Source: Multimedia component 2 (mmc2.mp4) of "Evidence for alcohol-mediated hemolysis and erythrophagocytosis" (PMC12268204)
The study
The authors ask how alcohol affects red blood cells (RBCs) and their handling by macrophages, using samples from heavy drinkers, ethanol-fed mice, human liver slices and a culture model. In the culture model, human THP-1 monocytes are turned into adherent macrophages with PMA, and human RBCs that were pretreated separately are then added.

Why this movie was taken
To watch macrophages and RBCs together live. The file has no descriptive caption; it is matched to the only live imaging in the text, THP-1 macrophages with ethanol-pretreated RBCs on an IncuCyte S3 system. The ethanol dose and pretreatment time for this movie are not stated (other experiments used, for example, 800 mM for 24 h). Single panel, greyscale transmitted light, no fluorescent marker. The stated interval is 2 min, the fastest the system allows; the file has about 16 distinct images. No clock or scale bar is visible in the frames supplied. A red arrow was added by the authors; its meaning is not explained.

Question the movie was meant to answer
What happens over time between the macrophages and the ethanol-pretreated RBCs around them?

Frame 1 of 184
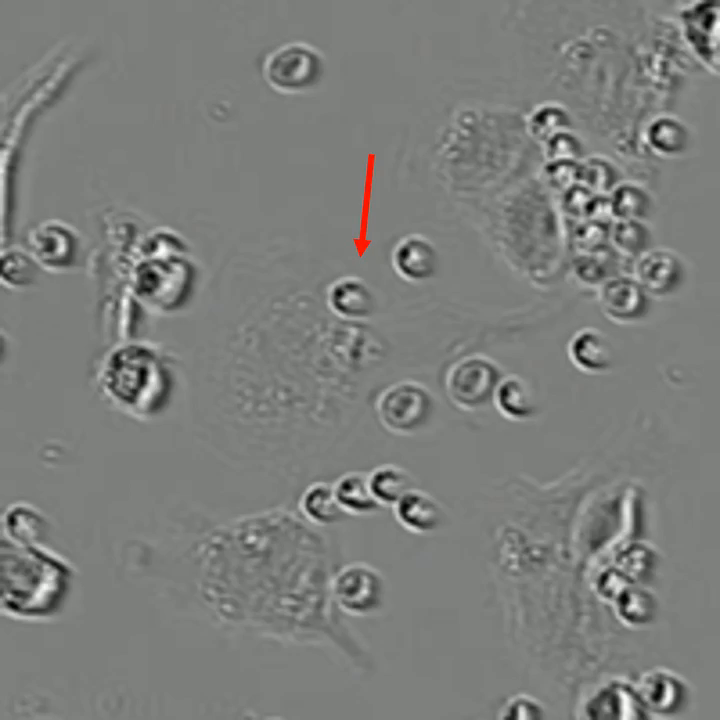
Two cell types share this dish: THP-1 macrophages, which PMA has made adherent, and human RBCs pretreated with ethanol. Macrophages normally clear old or damaged RBCs (erythrophagocytosis). From other work, they bind targets that expose phosphatidylserine, carry opsonins or have lost "don't eat me" signalling through CD47; actin then drives membrane around the target, and the phagosome delivers it to lysosomes, where haemoglobin is broken down and the haem iron recovered. The experiment asks whether ethanol-treated RBCs become such targets.

Several macrophages are well spread, with a granular, vesicle-rich centre thinning into a nearly invisible lamella. Others are elongated, or rounded and refractile with coarse contents; those could be poorly spread, dying or already loaded with RBCs. The RBCs are the small round cells. Some keep a central dimple, while others look more compact and strongly refracting, possibly spherocyte-like, although tilt or focus could mimic this. Many lie singly, but a dozen or so crowd against one macrophage, which suggests adhesion without proving it.

The arrowed RBC sits at the margin of a broadly spread macrophage, beside a coarse granular patch. Its outline is sharp and complete, so it is probably still outside. No phagocytic cup is evident, and one frame cannot separate binding from chance contact.

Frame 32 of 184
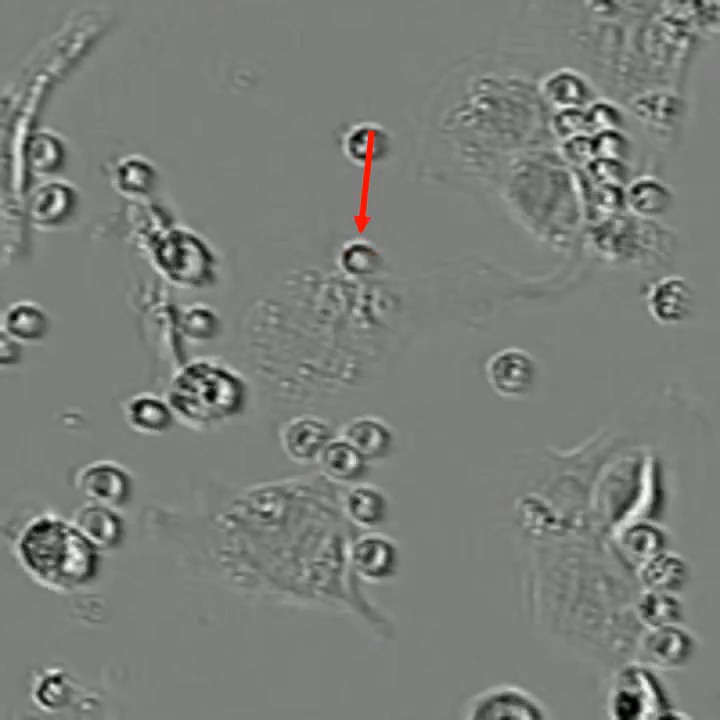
The arrowed RBC now looks tethered to its macrophage rather than resting there by chance. Corrected for the field's shift, it has moved by less than a third of its diameter (about 2 µm, taking an RBC as 7.5 µm) and keeps its place beside the coarse granular patch, while the free RBCs nearby have drifted away or been replaced. Receptor-ligand binding probably holds it, though nothing here identifies the receptor. Its outline is still complete and no cup is visible, so this is binding without demonstrated uptake in the second acquisition, about 2 minutes on at the stated interval.

The same sorting happens elsewhere. An RBC stays at the flank of the lower spread macrophage as the loose row beside it is replaced. The large cluster has thinned to a two-abreast column along its macrophage's margin, so only part of that crowd was firmly held. A few RBCs look knobbly, perhaps echinocytic.

A rounded, coarse-filled cell, probably the same one as before, has moved nearly two RBC diameters (about 14 µm) away from its rounded neighbour, yet a thin strand still reaches back toward it. Its body is therefore loosely anchored while part of it stays attached, as in a cell crawling or being carried off from an adhesion; its contents remain unidentified.

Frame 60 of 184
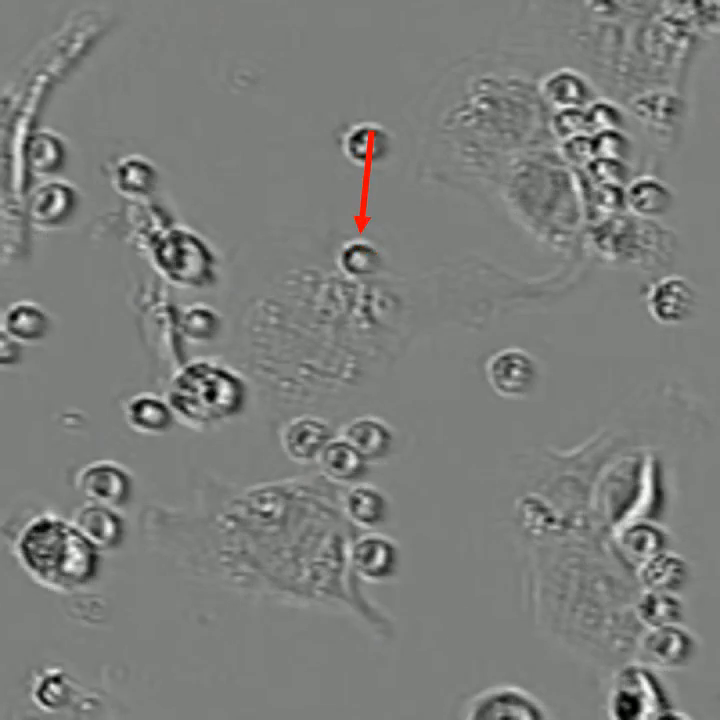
The system shows no new biology here. Every RBC has the same position, tilt and surface texture as in the last note, including the unattached ones that had been drifting and the knobbly ones, and the macrophages' vesicles, normally in constant motion, are unchanged. Living cells would not match this exactly after minutes, so this is the second acquisition shown again. Most of the frames since then only repeated the opening image, so no extra time has been sampled.

The arrowed RBC therefore remains where it was, with a complete outline at the edge of its macrophage and no visible phagocytic cup. The stillness is not evidence of firm binding or stalled uptake, and the case for tethering rests on the two acquisitions seen so far, in which this RBC stayed while free ones were exchanged and the crowd at the upper macrophage thinned.

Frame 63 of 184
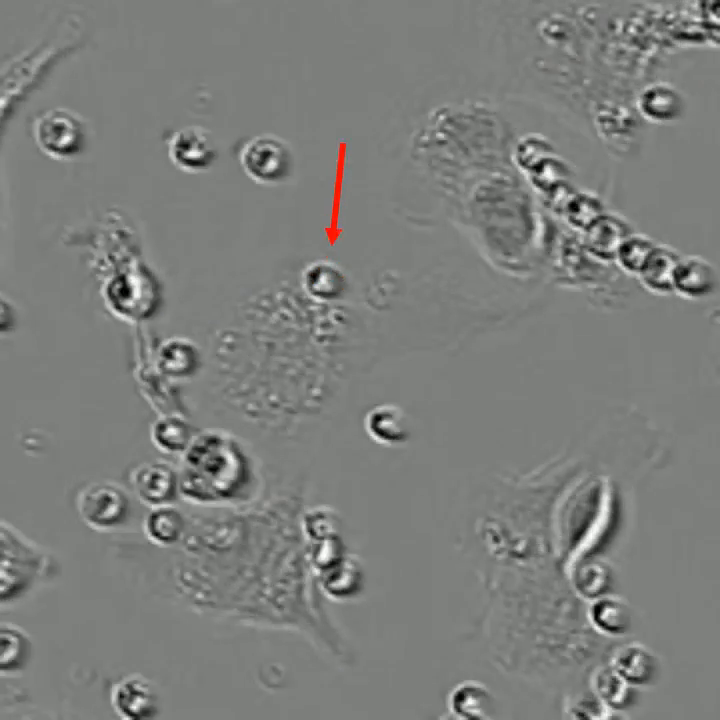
The macrophages are retaining some RBCs while the unattached ones reshuffle. In this third acquisition (nominally 4 minutes), the arrowed RBC has moved by less than a tenth of its diameter, corrected for the field's shift, while the vesicles beneath have rearranged and free RBCs nearby have come and gone, so tethering is better supported. The RBC may sit slightly nearer the coarse granular patch, but its outline is complete and there is no clear cup or engulfment.

Two RBCs hold their places at the lower macrophage's flank, with a third now squeezed between them, while the trio above has gone. The crowd at the upper macrophage is now a single-file row running beyond its margin, so many of those cells are probably loosely associated with each other or carried by fluid rather than individually bound.

The coarse-filled round cell has moved almost another two RBC diameters, to the lower macrophage's edge. Its distance from its rounded neighbour has grown from about 2.7 RBC diameters at the start to five, and the strand between them has become long, thin and beaded. This looks like membrane drawn out between an adhesion and a departing cell body, whether the body crawled or was pushed; its contents remain unidentified.

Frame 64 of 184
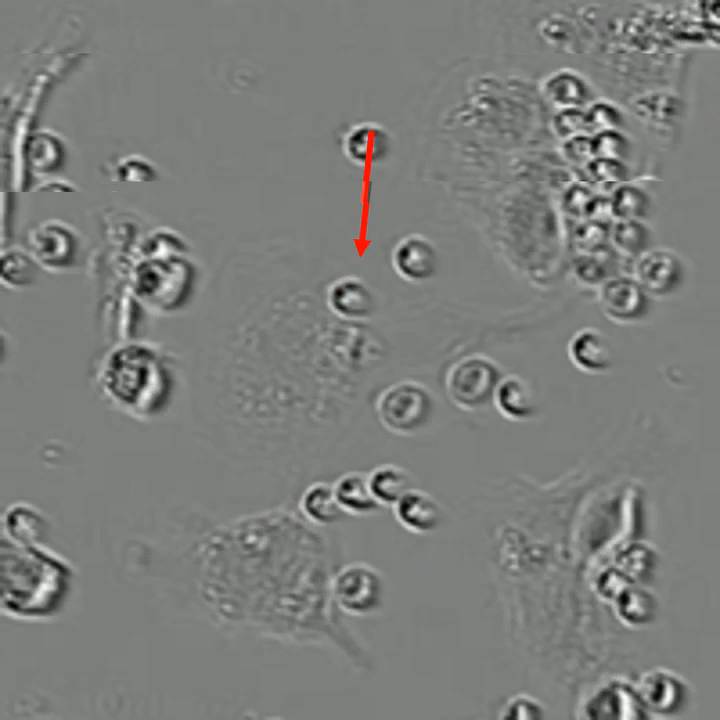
The system has not moved on here, because the opening acquisition has returned. The dozen RBCs at the upper macrophage, the row above the lower macrophage and the free cells around the arrowed RBC all repeat the first image, apart from torn strips of later images across the top of the field. The crowd has not regathered, and the coarse-filled round cell has not drifted back to its neighbour.

The narrow gap between the arrowed RBC and the granular patch is likewise the starting arrangement, not a retreat. The biological state reached so far is still that of the last note: a tethered arrowed RBC without a visible cup, a single-file row at the upper macrophage, and a coarse-filled cell trailing a beaded strand.

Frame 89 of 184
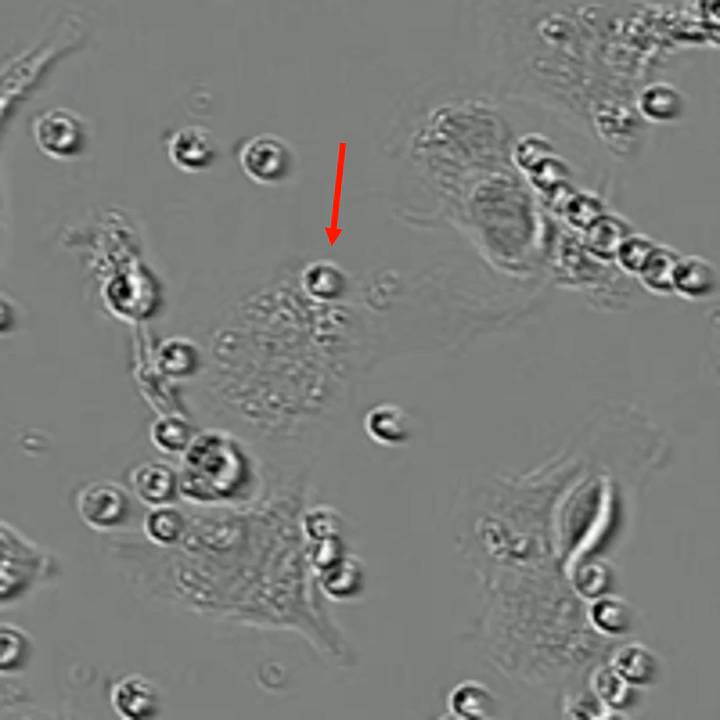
The macrophages still hold a small set of RBCs, but this is the third acquisition again, so it adds clarity rather than time. The single file at the upper macrophage, the coarse-filled round cell against the lower macrophage and every free RBC repeat the arrangement seen at frame 63.

Compared with the opening image, the arrowed RBC has moved by only about a quarter of its diameter while every free neighbour has gone or changed, so tethering stands. It now touches the granular region, but its outline is complete and no cup encloses it, so uptake is still undemonstrated.

The arrowed macrophage's vesicles are crisper than at the start, with texture contrast up about 1.7-fold, against only about 1.2-fold in the lower macrophage. Trafficking or thickening of this cell could cause that, as could a small local focus difference.

The coarse-filled cell's trailing strand is clearer here: it runs from the rounded neighbour to just short of the moving body, with beads along it, as membrane left under tension often does.

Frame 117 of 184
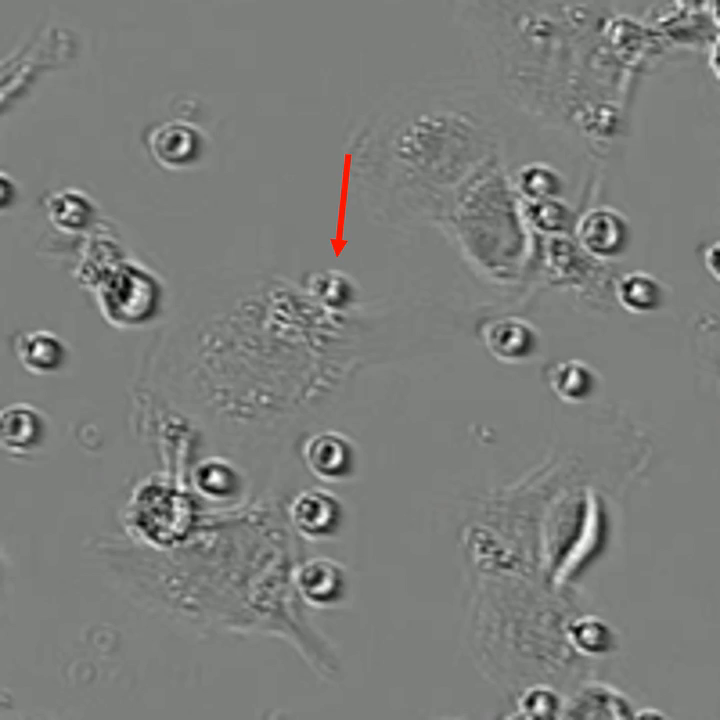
The macrophage may be starting to take in the arrowed RBC, but the sign is local and modest. In this fourth acquisition (nominally 6 minutes) the RBC's macrophage-facing side merges with coarse granules while its outer side stays dark and clear. Its overall contrast lies at the low end of the range for free RBCs in the same image, so the change is in the contact rather than a general fading. Membrane spreading over the contact side would look like this; so would tilt, or vesicles crowding beneath it. No closed phagosome is visible. The RBC also sits about two thirds of a diameter (5 µm) from its earlier place, so its tether is not rigid.

The strand between the two rounded cells has gone from the neighbour's side. The coarse-filled cell, about one and a half RBC diameters further on, now has a straight process ending where the beaded strand used to reach, and another over the lower macrophage. The strand has probably let go of the neighbour while its lower end stayed stuck, which favours a living cell with a contractile, anchored tail over a drifting one.

The upper RBC file has dispersed, leaving two against that macrophage and one against the granular cell beside it. The RBC at the lower macrophage's flank is still in place.

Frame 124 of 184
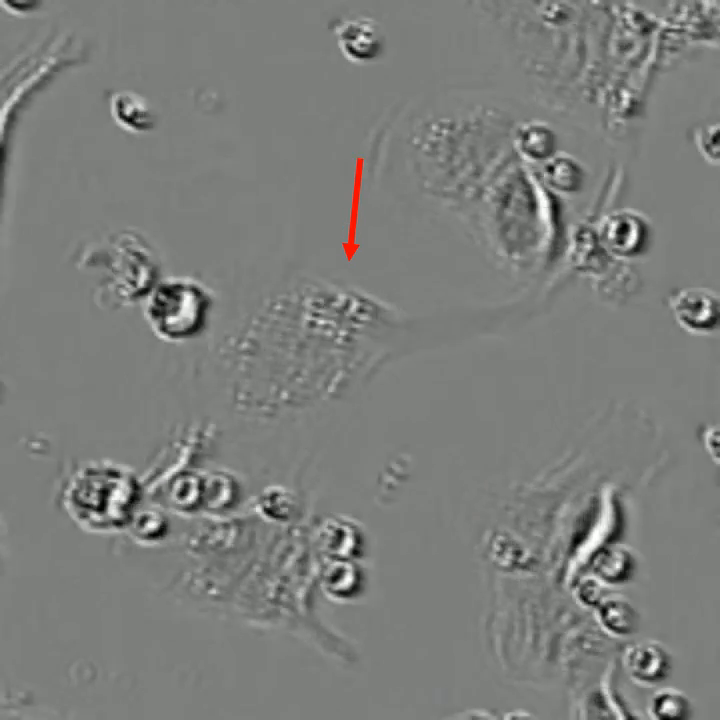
The arrowed RBC is no longer separable from its macrophage. In this fifth acquisition (nominally 8 minutes) coarse granules and a smooth cell margin occupy its former place, with well under half the contrast of the free RBCs, which remain sharp. Its macrophage-facing side had already blended in, so membrane closing over it is a reasonable reading, and the interval allows it: Fcγ-receptor cups can engulf human RBCs in 2–3 min, whereas sinking through complement receptor 3 takes 10–25 min [PMC7948798]. However, an ingested RBC often stays visible as a round body and none is evident here. Lysis or detachment between images could also explain the loss.

The same macrophage is reshaping: its broad lamella toward the upper macrophage is now a narrow, defined process, probably through actomyosin-driven retraction. The upper macrophage's ridge has sharpened about 1.5-fold in contrast in the same interval, so the two connected cells may be contracting and thickening together.

The coarse-filled round cell has moved about two RBC diameters, yet its process still ends within about half a diameter of the same spot and slants toward the displaced body. This supports real anchorage, but the cell could have been pulled rather than crawling. Elsewhere, the RBC at the lower macrophage's flank and the one at the granular cell hold, while others regroup, including three against the right-hand macrophage.

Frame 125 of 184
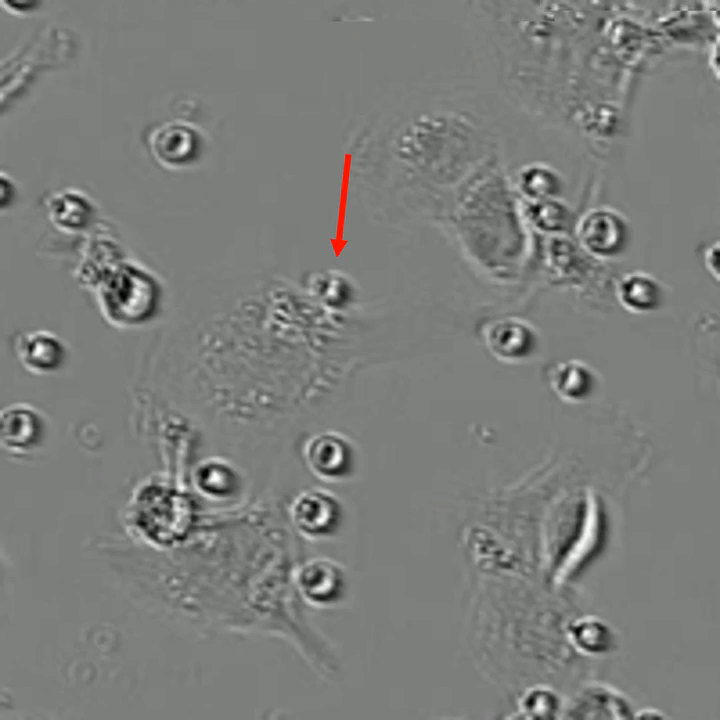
The arrowed macrophage has not released its RBC; the fourth acquisition is being shown again. The RBC, the broad lamella, the two processes of the coarse-filled cell and the two RBCs at the upper macrophage all return together, exactly as at frame 117. Cells cannot undo all of those changes at once, and macrophages do not normally return an intact RBC from a sealed phagosome within minutes.

This image came before the one in which the RBC was missing: each new acquisition has first appeared about 31 frames after the last, and the replays between them go back to earlier ones. The RBC's loss, the lamella's retraction and the round cell's displacement therefore remain the latest state. Before the loss, the RBC was attached with its inner side blending into the coarse granules. Partial wrapping by macrophage membrane remains possible, but so does tight contact with a tilted RBC.

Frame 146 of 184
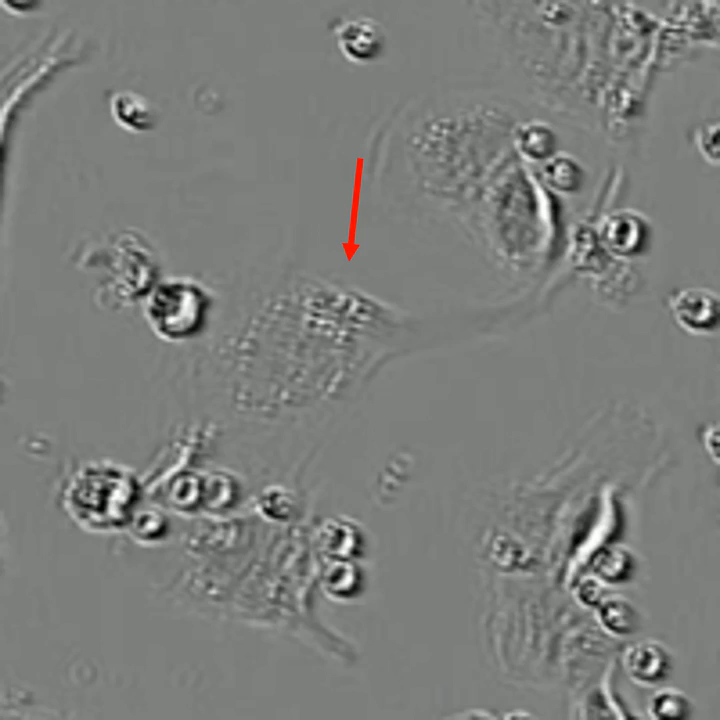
The arrowed macrophage is again without a visible RBC, and its broad lamella is drawn into a tapering process reaching the granular cell beside the upper macrophage. This is the fifth acquisition of frame 124 returning, so it shows the latest state more clearly but is not independent confirmation. Probably the far end of the lamella stayed adherent while actomyosin pulled in the membrane between. Coarse granules and a smooth edge lie where the RBC sat, with no RBC-sized vacuole among them. Engulfment fits, but so do lysis and detachment, perhaps as the edge retracted.

The coarse-filled round cell lies about two RBC diameters from where it was in the fourth acquisition, while its process still ends near the same spot and has swung toward the displaced body. That end is therefore anchored, and the second process over the lower macrophage is no longer evident.

Two RBCs again lie against the upper macrophage, but about a diameter from where the earlier pair sat, so they slid or were replaced. The refractile edge there suggests thickening. Three RBCs crowd the right-hand macrophage's ridge, where only one sat nearby before; contact is clear, uptake is not.

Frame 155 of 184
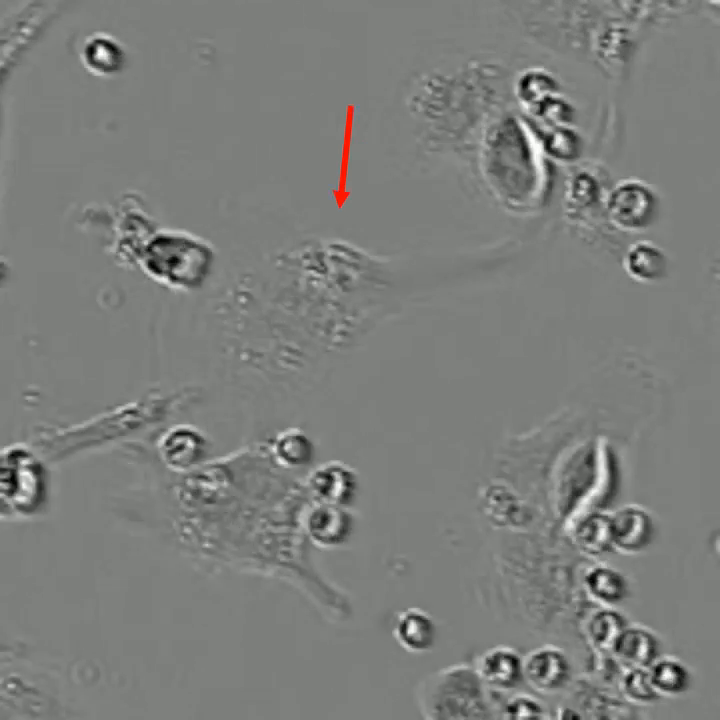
The coarse-filled round cell now looks like a living cell stretched from a firm anchor. In this sixth acquisition (nominally 10 minutes) its body, partly outside the field, lies more than two RBC diameters farther from that anchor, yet the far end of its process has stayed within a fraction of a diameter of the same spot. The process is longer and broader, with a small granular body inside, so membrane and cytoplasm have probably been drawn or pushed into it. At about 9 µm/min the body is moving quickly for a macrophage, so a passive pull, or an interval longer than 2 minutes, is as plausible as active crawling.

The arrowed macrophage keeps its process toward the granular cell, so that adhesion persists, and no RBC has reappeared at its margin. A faint arc about as long as an RBC is wide lies just inside that margin beside the granules. An engulfed, index-matched RBC could look like this, but so could regrouped vesicles or a folded edge, and no closed phagosome boundary is visible.

Two RBCs hold at the lower macrophage's flank while a neighbour has left, and one stays at the granular cell. The upper macrophage now has three instead of two, and those at the right-hand macrophage's ridge have rearranged, so contact there is loose.

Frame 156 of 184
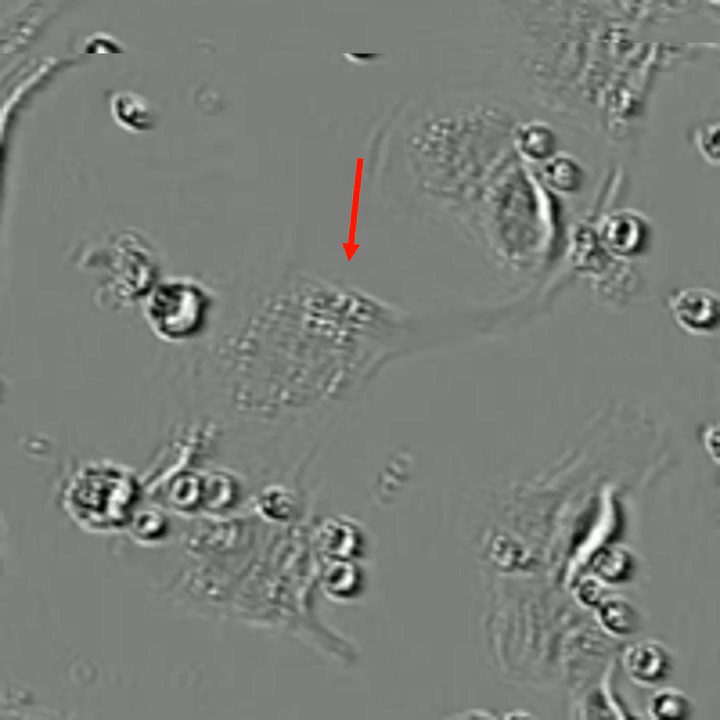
The coarse-filled round cell has not been pulled back to its anchor: apart from a thin torn strip at the top, this is the fifth acquisition shown again. The shorter process, the two RBCs at the upper macrophage and the three at the right-hand ridge all match frame 146, so they describe the state before the last note rather than a contraction after it.

The absence of the arc inside the arrowed macrophage's margin is likewise the earlier appearance, with granules where the RBC used to sit, and does not count against an engulfed RBC. Its process to the granular cell is present in both acquisitions, so that adhesion held between them. The RBC's fate remains unresolved.

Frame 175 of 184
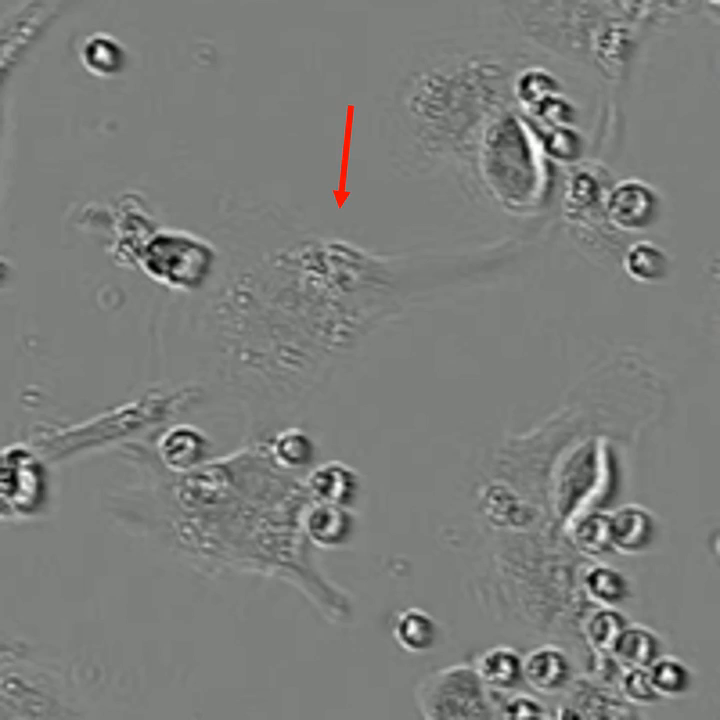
The system is back at its latest recorded state, and nothing has changed since frame 155: the same sixth acquisition is held to the end of the movie. The coarse-filled cell is stretched out from its anchor, its body more than two RBC diameters from where it lay in the fifth acquisition, while the granular tip of its process holds the same area. Firm adhesion at the tip with cytoplasm drawn between still fits, whether the cell crawled or was pulled.

The arrowed macrophage shows no RBC at its margin in either of the last two acquisitions. The faint arc inside that margin is compatible with an engulfed RBC, but seeing it again here is not independent support, and no phagosome boundary is clear.

The lower macrophage holds two RBCs at its flank. One of these sites has been occupied in all six acquisitions, apparently by the same RBC, which moved by no more than about a third of its diameter at each step, with no sign of ingestion. RBCs at the right-hand ridge are rearranged. Selective binding is therefore well supported; completed uptake is not.

